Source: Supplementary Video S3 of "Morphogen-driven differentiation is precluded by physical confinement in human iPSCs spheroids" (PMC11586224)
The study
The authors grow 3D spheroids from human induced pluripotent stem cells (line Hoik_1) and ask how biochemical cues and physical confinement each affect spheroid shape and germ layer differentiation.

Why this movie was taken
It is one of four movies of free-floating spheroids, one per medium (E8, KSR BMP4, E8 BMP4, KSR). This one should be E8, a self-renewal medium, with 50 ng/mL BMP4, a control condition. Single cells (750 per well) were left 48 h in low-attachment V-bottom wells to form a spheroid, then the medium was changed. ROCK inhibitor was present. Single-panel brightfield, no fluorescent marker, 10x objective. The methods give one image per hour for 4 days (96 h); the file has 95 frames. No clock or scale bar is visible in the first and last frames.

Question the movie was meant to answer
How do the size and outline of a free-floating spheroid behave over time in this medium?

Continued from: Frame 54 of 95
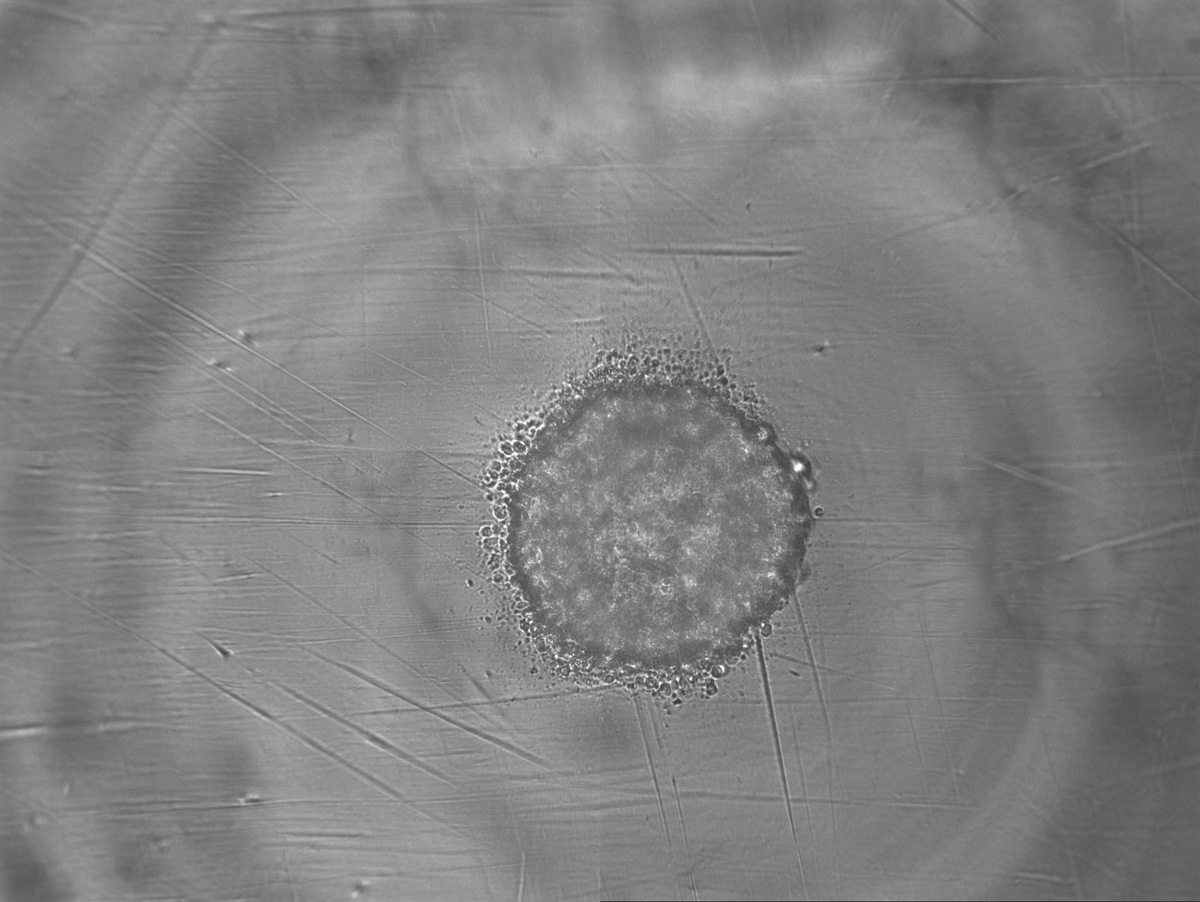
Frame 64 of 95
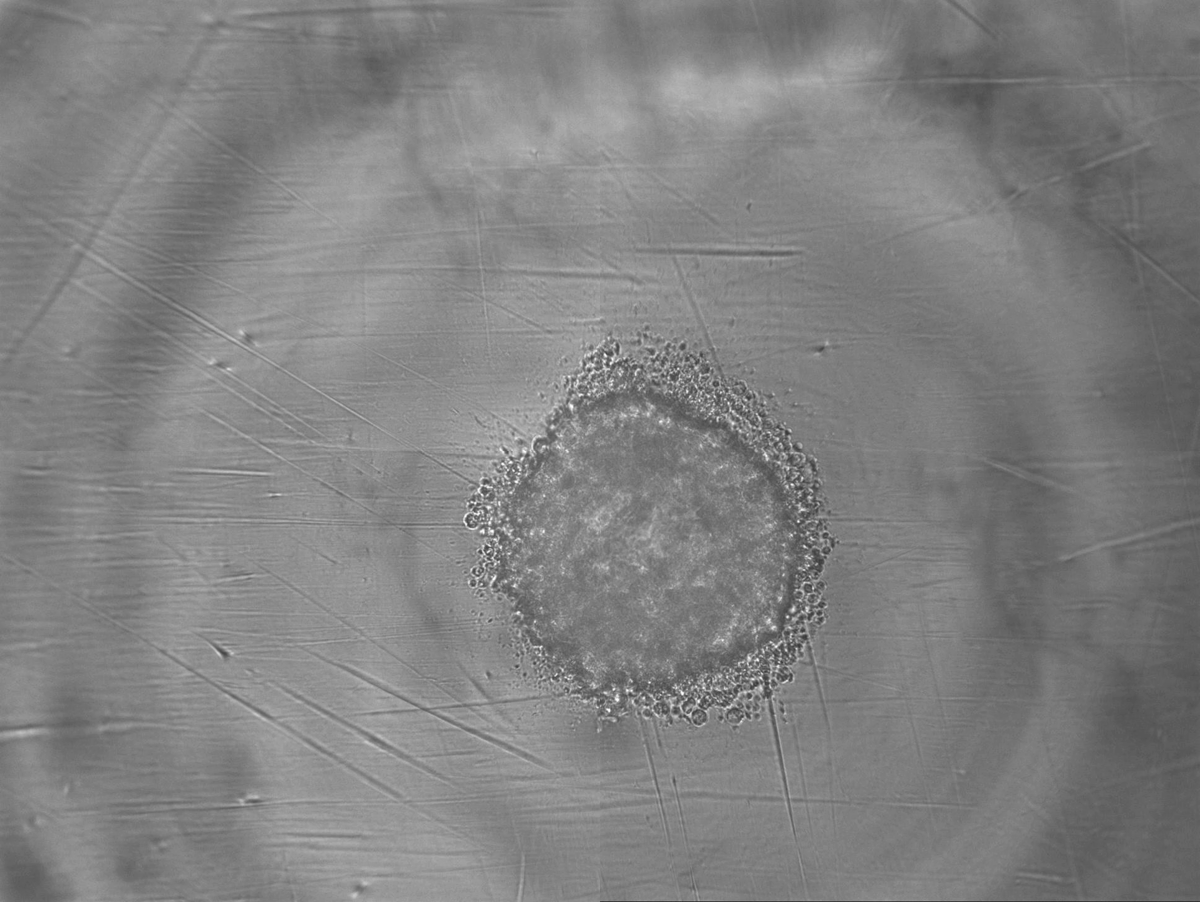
The spheroid's core almost stops enlarging while its loose coat thickens, so division is now probably offset by loss of cells to the surface, or has itself slowed. Over ten hours the core's mean diameter rises by only 1-2%, whereas unopposed daily division would add roughly 10%. Core plus coat becomes about 5% wider in mean diameter by frames 59-62 and then holds. The mostly bare right flank is covered from below upward by frame 59, completing the coat; the underside also deepens, while the top and left gain less. Because the right flank and underside thicken without the other sides being stripped, redistribution alone explains this poorly; continued extrusion of cells, probably many dying, and swelling fit better, though debris settling round the core could add to it. BMP4 could contribute, but nothing here isolates its effect.

The core's outline turns angular, then tapers toward the top with a flattened upper right side around frames 59-61, and partly rounds again. Tilt, or uneven tension relaxing under cohesion, is likelier than budding. The coat now overlies the dark rim on the left, so that core boundary is less certain.

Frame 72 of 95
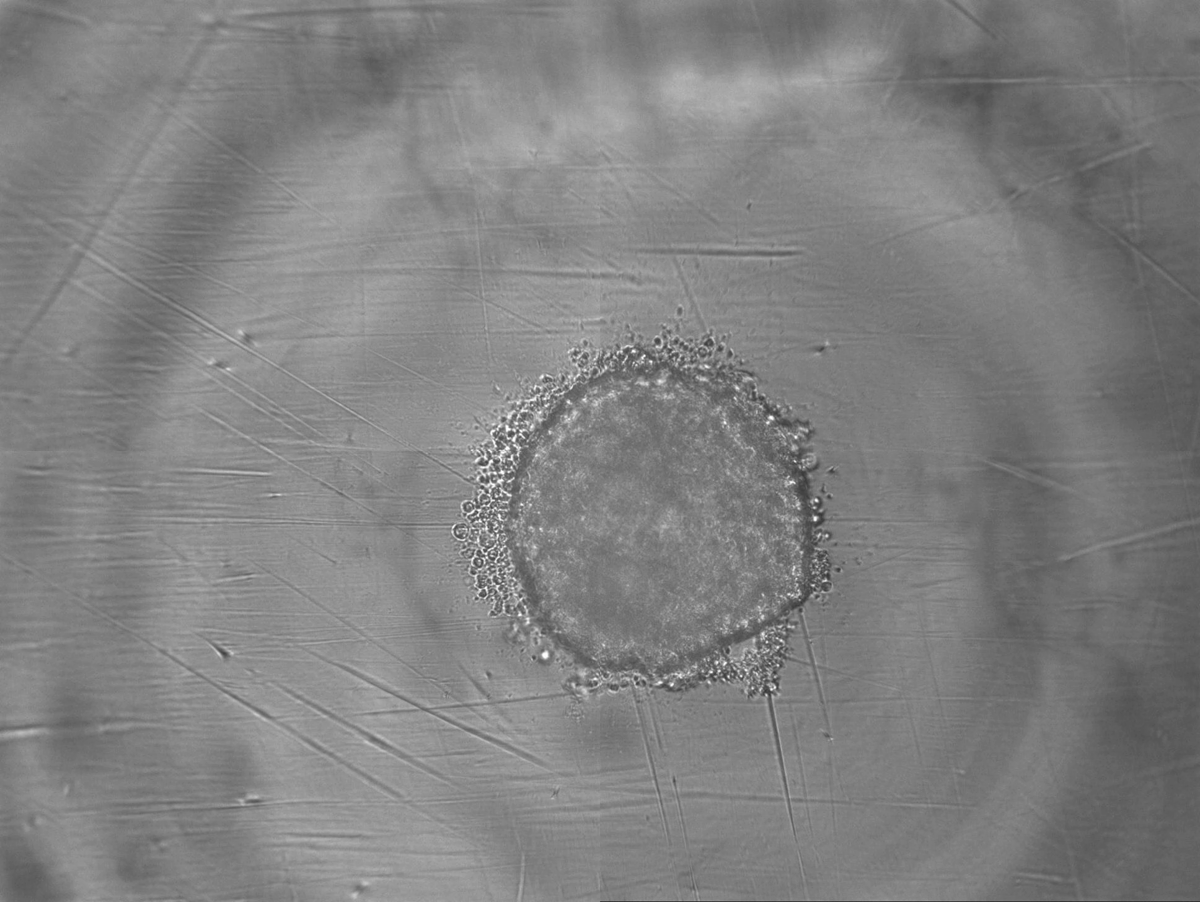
The spheroid stays cohesive and grows slightly while its nearly complete coat of loose cells breaks up into patches. The core's mean diameter is about 3% larger after eight hours, less than the roughly 8% expected from unopposed daily division. Proliferation may therefore slightly exceed loss, but tilt could also account for the small gain.

The coat thins beneath the core by frame 67, later over the top and right flank, while large vesicle-like bodies bank up along the left flank. Weakly held, probably dying cells are likely detaching or being redistributed by drift and tilt, so the complete coat noted at frame 64 was temporary.

At the lower right, retained material becomes a granular, pointed wedge. The core's dark rim runs unbroken behind it, which fits a loose aggregate better than a bud. The left core boundary is now clear again, and the outline is rounder apart from flattened right and lower right sides.

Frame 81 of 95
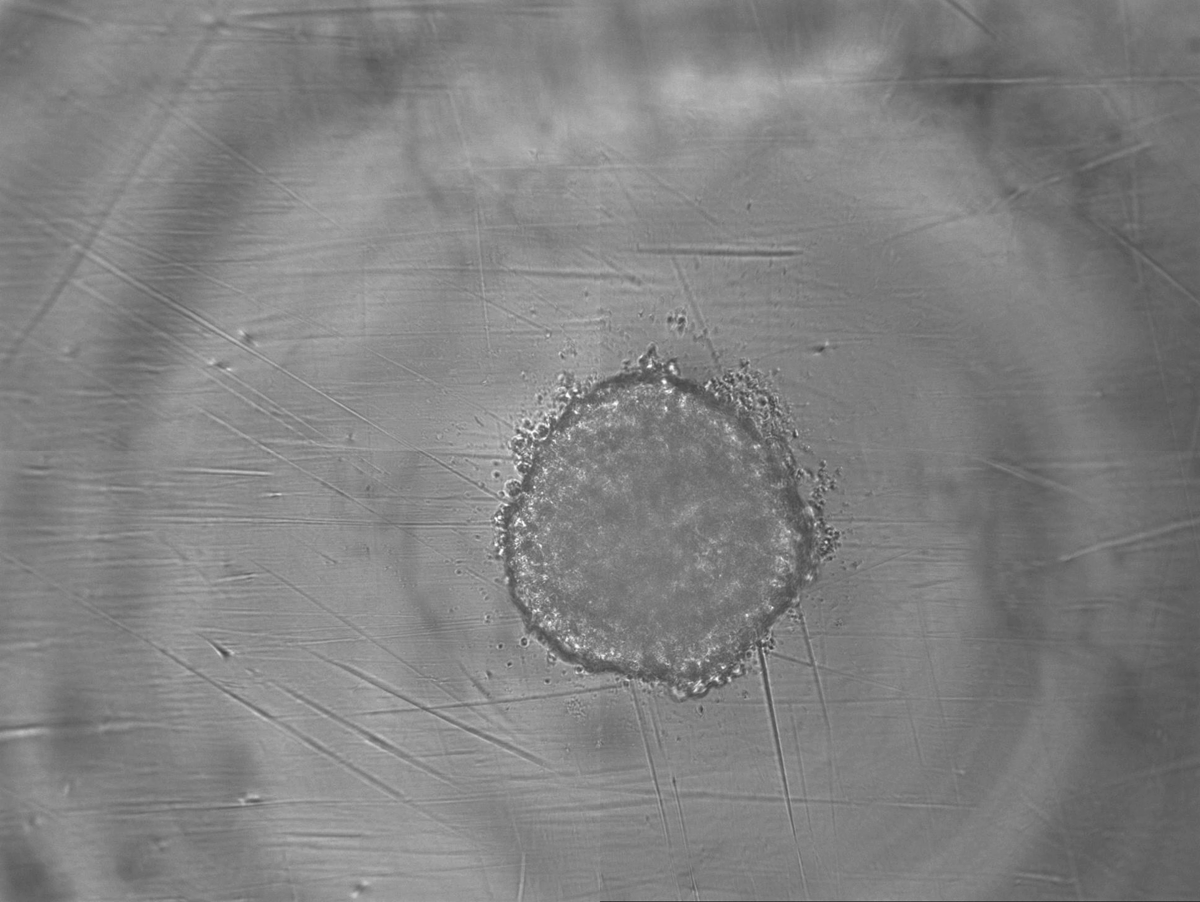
The spheroid loses much of its loose coat while its cohesive core shows no clear net growth over nine hours. Core width rises by several percent up to frame 79, then falls back, while height barely changes. This fits tilt or deformation better than added volume; any proliferation is probably offset by cell loss or compaction.

The granular wedge at the lower right shrinks by frame 75 and is gone by frame 77, leaving an intact core edge, which strengthens the case for a loose aggregate over a bud. The left-flank bank thins more gradually, and the top layer thins mainly after frame 78. Particles scattered beyond the surface support detachment, though some bodies may have rotated out of view. Removal or dispersal now outpaces replenishment of the coat.

The right side becomes a blunt corner at frame 79, then partly relaxes, as expected from tilt or surface tension. Bright granules become more evident just inside the rim; they could reflect rounded peripheral cells, surface relief or focus, so they do not establish a differentiated outer layer.

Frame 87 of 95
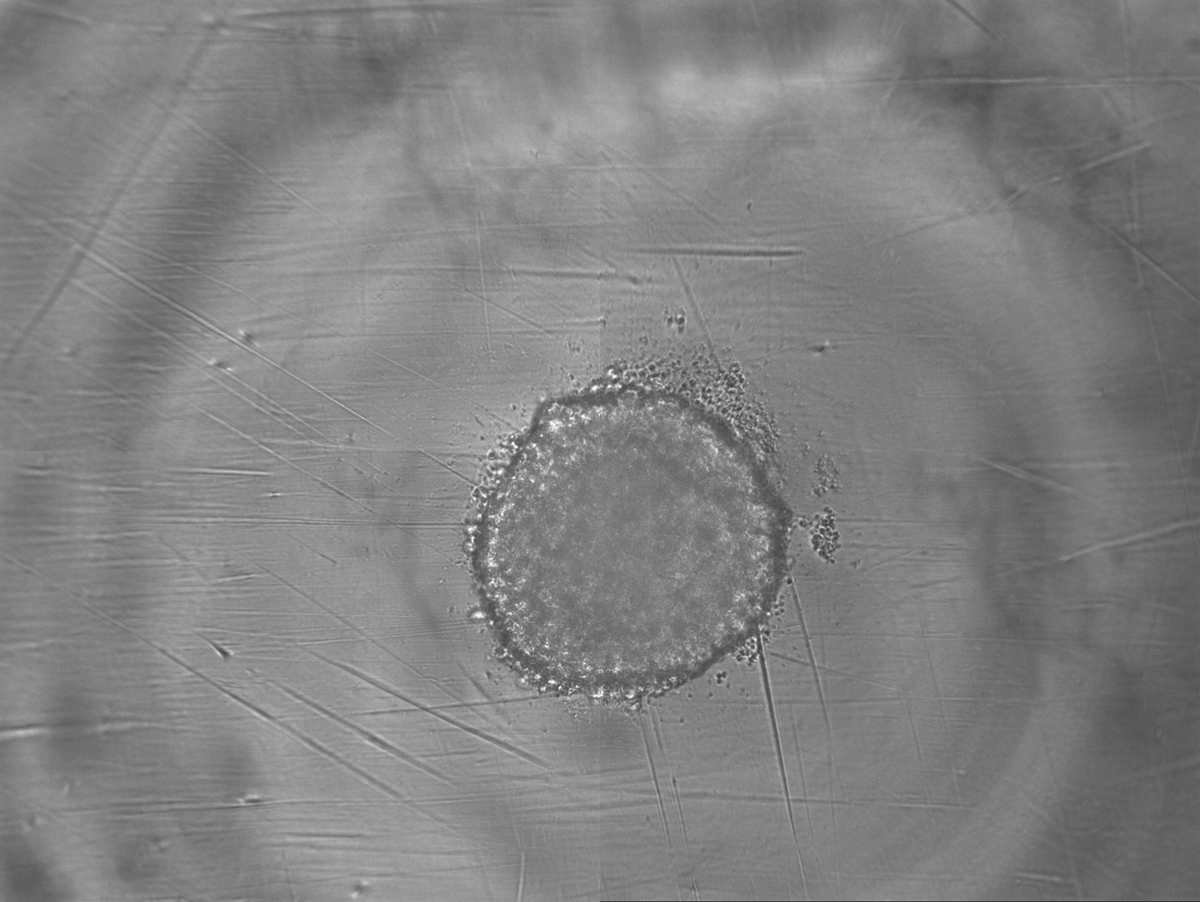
The spheroid stays cohesive without net growth over these six hours, then slides away from debris it had already shed. Core width and height stay within about 5%, dipping slightly midway and recovering; unopposed daily division would add roughly 6% to each, so loss or compaction probably still offsets proliferation.

A clump beside the right flank holds its place from frame 83 while the core moves left by nearly 10% of its diameter, mostly in the last hour, opening a clear gap. The core also turns about 20 degrees counterclockwise by frame 84 and back by frame 85, while most of the surrounding debris does not turn with it. That debris was therefore resting in the well, not attached, as were probably many bodies now fanned beyond the upper right. Part of what I called coat in earlier notes may likewise have been settled debris.

The right corner rounds off by frame 83, and a blunt shoulder appears at the upper left from frame 85, continuous with the dark rim. Tilt or uneven tension is likelier than budding. Bright granules persist inside much of the rim, so local relief alone explains them less well, but optical edge effects remain possible.

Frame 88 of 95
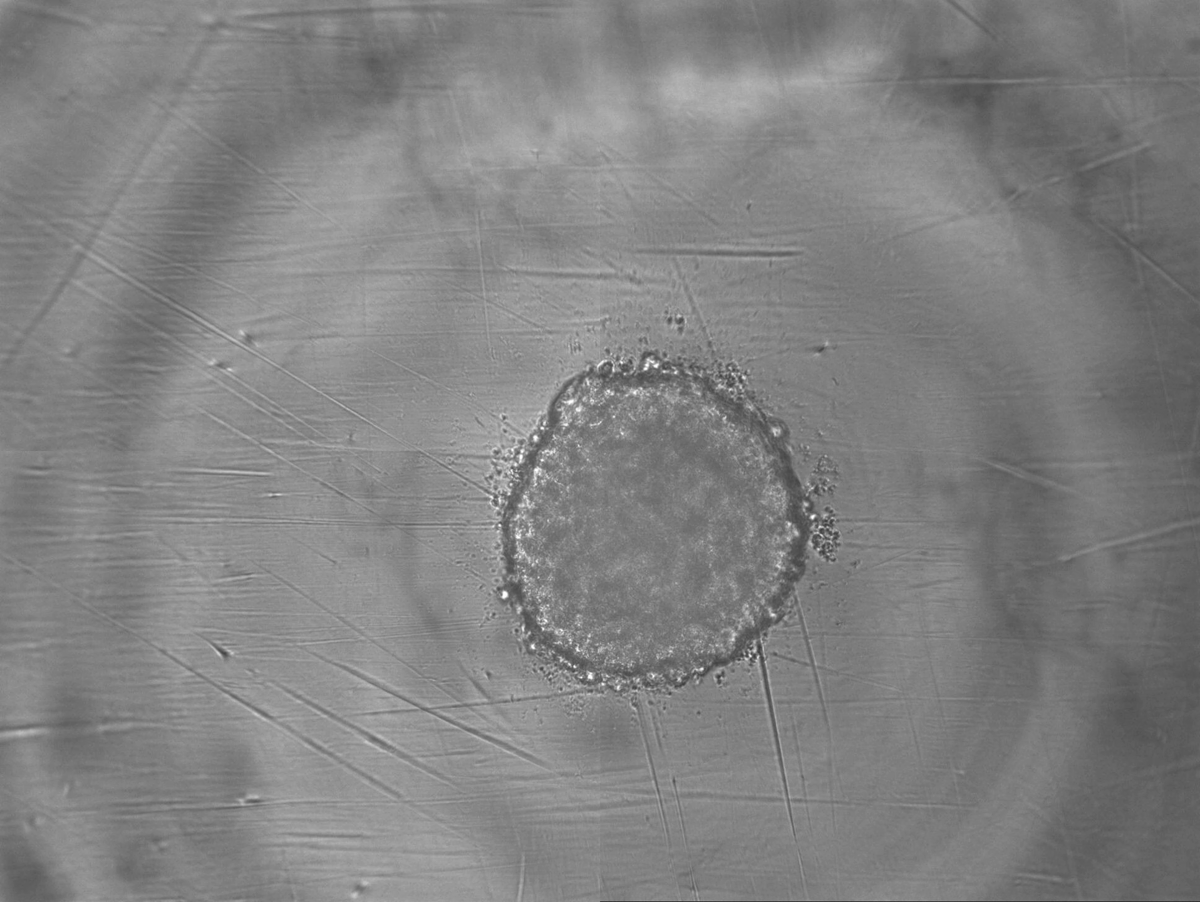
The spheroid slides back as one cohesive body, reversing most of the leftward part of its last slide and closing the gap to the shed clump. The core moves right and upward by nearly 10% of its diameter, while the clump beside its right flank stays put, confirming that this debris rests in the well. The core also advances over the upper right debris field and hides part of it, so the apparent thinning there need not mean clearance.

In contrast, a bright body on the lower left rim travels with the core, so it is probably still attached. It and the upper left shoulder keep nearly the same angles, arguing against much in-plane rotation.

The core is about 3% narrower and no shorter, with a softer shoulder and right corner. Tilt or relaxing surface tension fits better than cell loss, and no growth is evident. Fresh bright bodies on the upper right rim could be extruding cells, blebs or bodies tilted into profile.

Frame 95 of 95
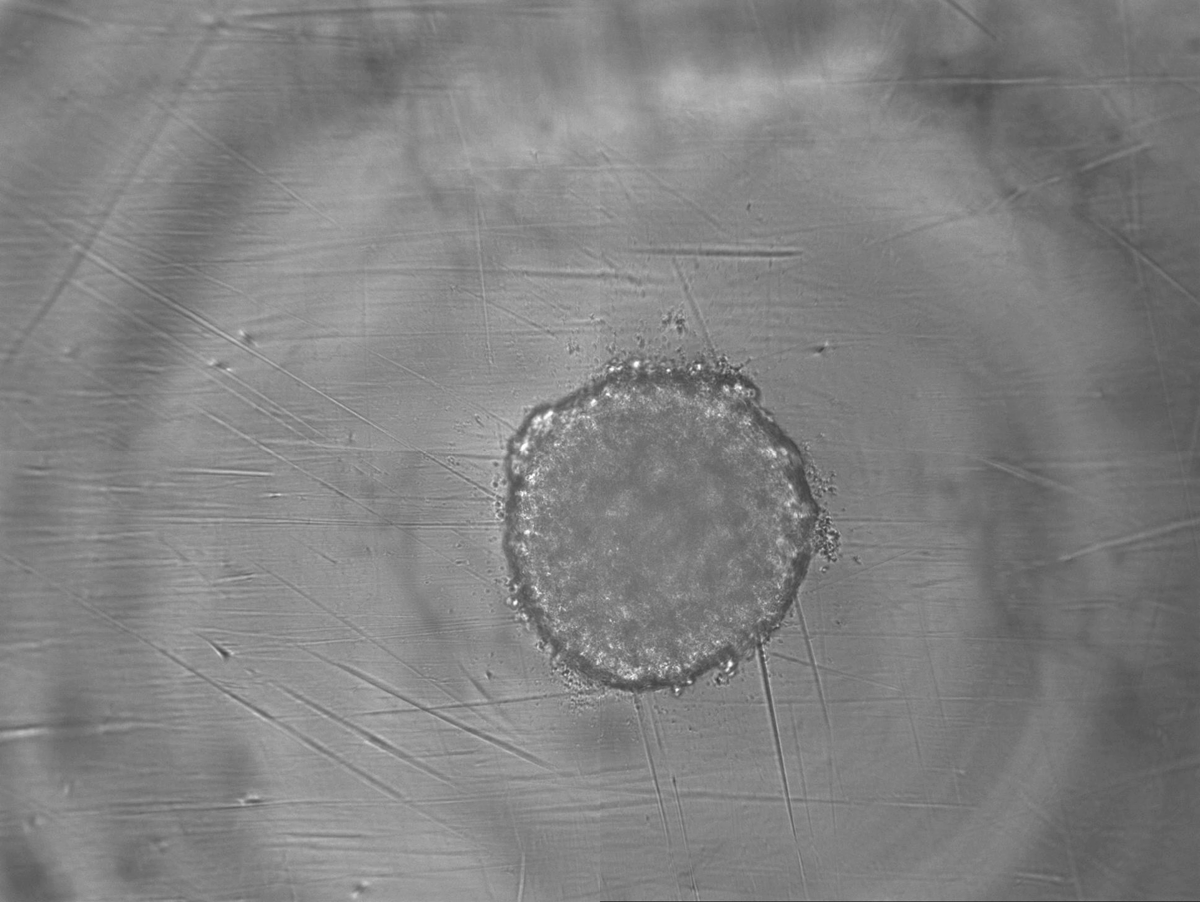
The spheroid ends the movie cohesive and still broadly round, turning and flexing more than it grows. The core's mean diameter is only about 2% larger after seven hours, whereas unopposed daily division would add about 7%. Cell loss or compaction probably still offsets proliferation, and the main enlargement remains that of the first two days.

The whole body turns about 50 degrees counterclockwise by frame 91, carrying the upper left shoulder down to the left flank and the bright bodies underneath with it, then swings roughly halfway back by the end. The settled clump at right and the debris beyond the upper right do not turn, which supports their resting in the well. The shoulder becomes a sharper corner with a shallow notch below by frame 91, then blunts by the end. Since it persists and turns with the core, with bright granules inside it, it is more probably a real surface irregularity than the relaxing bulge I suggested at frame 88, though the continuous dark rim gives no sign of a separate bud.

Loose bodies thin along the left flank, while the core advances against the settled clump and hides part of it. Bright bodies still come and go at the rim, so shedding probably continues. Whether BMP4 has changed cell fate remains unmarked.

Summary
Human iPSCs enter the movie as one cohesive spheroid, probably held together mainly by E-cadherin contacts, since ROCK inhibitor weakens actomyosin tension, while weakly bound or dying cells collect outside it. The core grows mainly in the first 46 hours (frames 1-47), when its mean diameter rises about 36%. If it is near-spherical, its volume rises about 2.5-fold, a doubling roughly every 35 hours, so proliferation probably exceeds loss, though swelling or flattening could contribute.

Growth then slows sharply. Between about 53 and 63 hours (frames 54-64), a nearly complete coat of rounded and vesicle-like bodies builds around a core of almost constant size, as expected if division is balanced by extrusion and death. The coat becomes patchy by 71 hours (frame 72) and is much thinner by 80 hours (frame 81). By 94 hours the core is only about 8% wider than at frame 47, or roughly a quarter to a third larger in volume. The unanchored body repeatedly slides and flexes, and turns as a whole, by about 150 degrees between frames 8 and 18, but never splits or forms a clear bud. Division, death and fate are unmarked.

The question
The movie answers the descriptive question well, but only for one spheroid whose medium is inferred. The core's mean diameter is about 9% above its starting value by frame 15 and 36% by frame 47. It then gains 2-3% by frame 64 and ends about 8% above frame 47, with a small rise, a dip and a late recovery on the way. It stays compact and broadly round. Corners, flattened sides and scalloping come and go, leaving a slightly angular outline at the end. The outline of core plus debris behaves differently, expanding around frames 59-64 and then shrinking, so a measurement including the coat would mislead. Tilt and the lack of a scale bar limit precision.

The study's other free-floating movies give context, with media also inferred from file order. The one matched to E8 alone stays round but widens about 2.3-fold without levelling off, and the two matched to KSR media elongate and extend lobes. This spheroid therefore shares the round outline of the first but not its growth. With one spheroid per medium, whether BMP4 causes the slowdown or shedding is not answered here.

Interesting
Growth slows before the most complete coat builds (frames 47-64). Extrusion or death may offset division, or proliferation may fall. Other hiPSC aggregates kept in ROCK inhibitor maintained their growth rate over five days [PMC9687832], and the E8-matched spheroid keeps growing, so a limit set by size alone is unlikely. I am fairly sure of the slowdown but not its cause. EdU and cleaved caspase-3 staining, with and without BMP4 or a BMP receptor inhibitor, would separate these.

The coat is temporary (frames 54-81), and its attachment changes. Between frames 8 and 18 the loose bodies turn with the core, so they are attached; between frames 83 and 95 much of the debris stays still while the core slides and turns. It may reflect a wave of cell loss followed by dispersal and settling. I am moderately sure shedding contributes. Frequent imaging with a membrane label and a viability dye, plus counts of shed cells, would test it.

By frame 95 bright granules concentrate near the rim, while the centre looks smoother than in frame 1. Central texture keeps fading after frame 47, when the core barely widens, whereas the texture near the rim holds, so greater thickness alone explains it poorly. This could mean a distinct outer layer, peripheral rounding, or edge optics and denser packing. The other movies' spheroids also become smoother in the centre, so it need not be specific to BMP4. I have low confidence in layering. Optical sections stained for OCT4, brachyury, GATA3, E-cadherin and actin would test it.

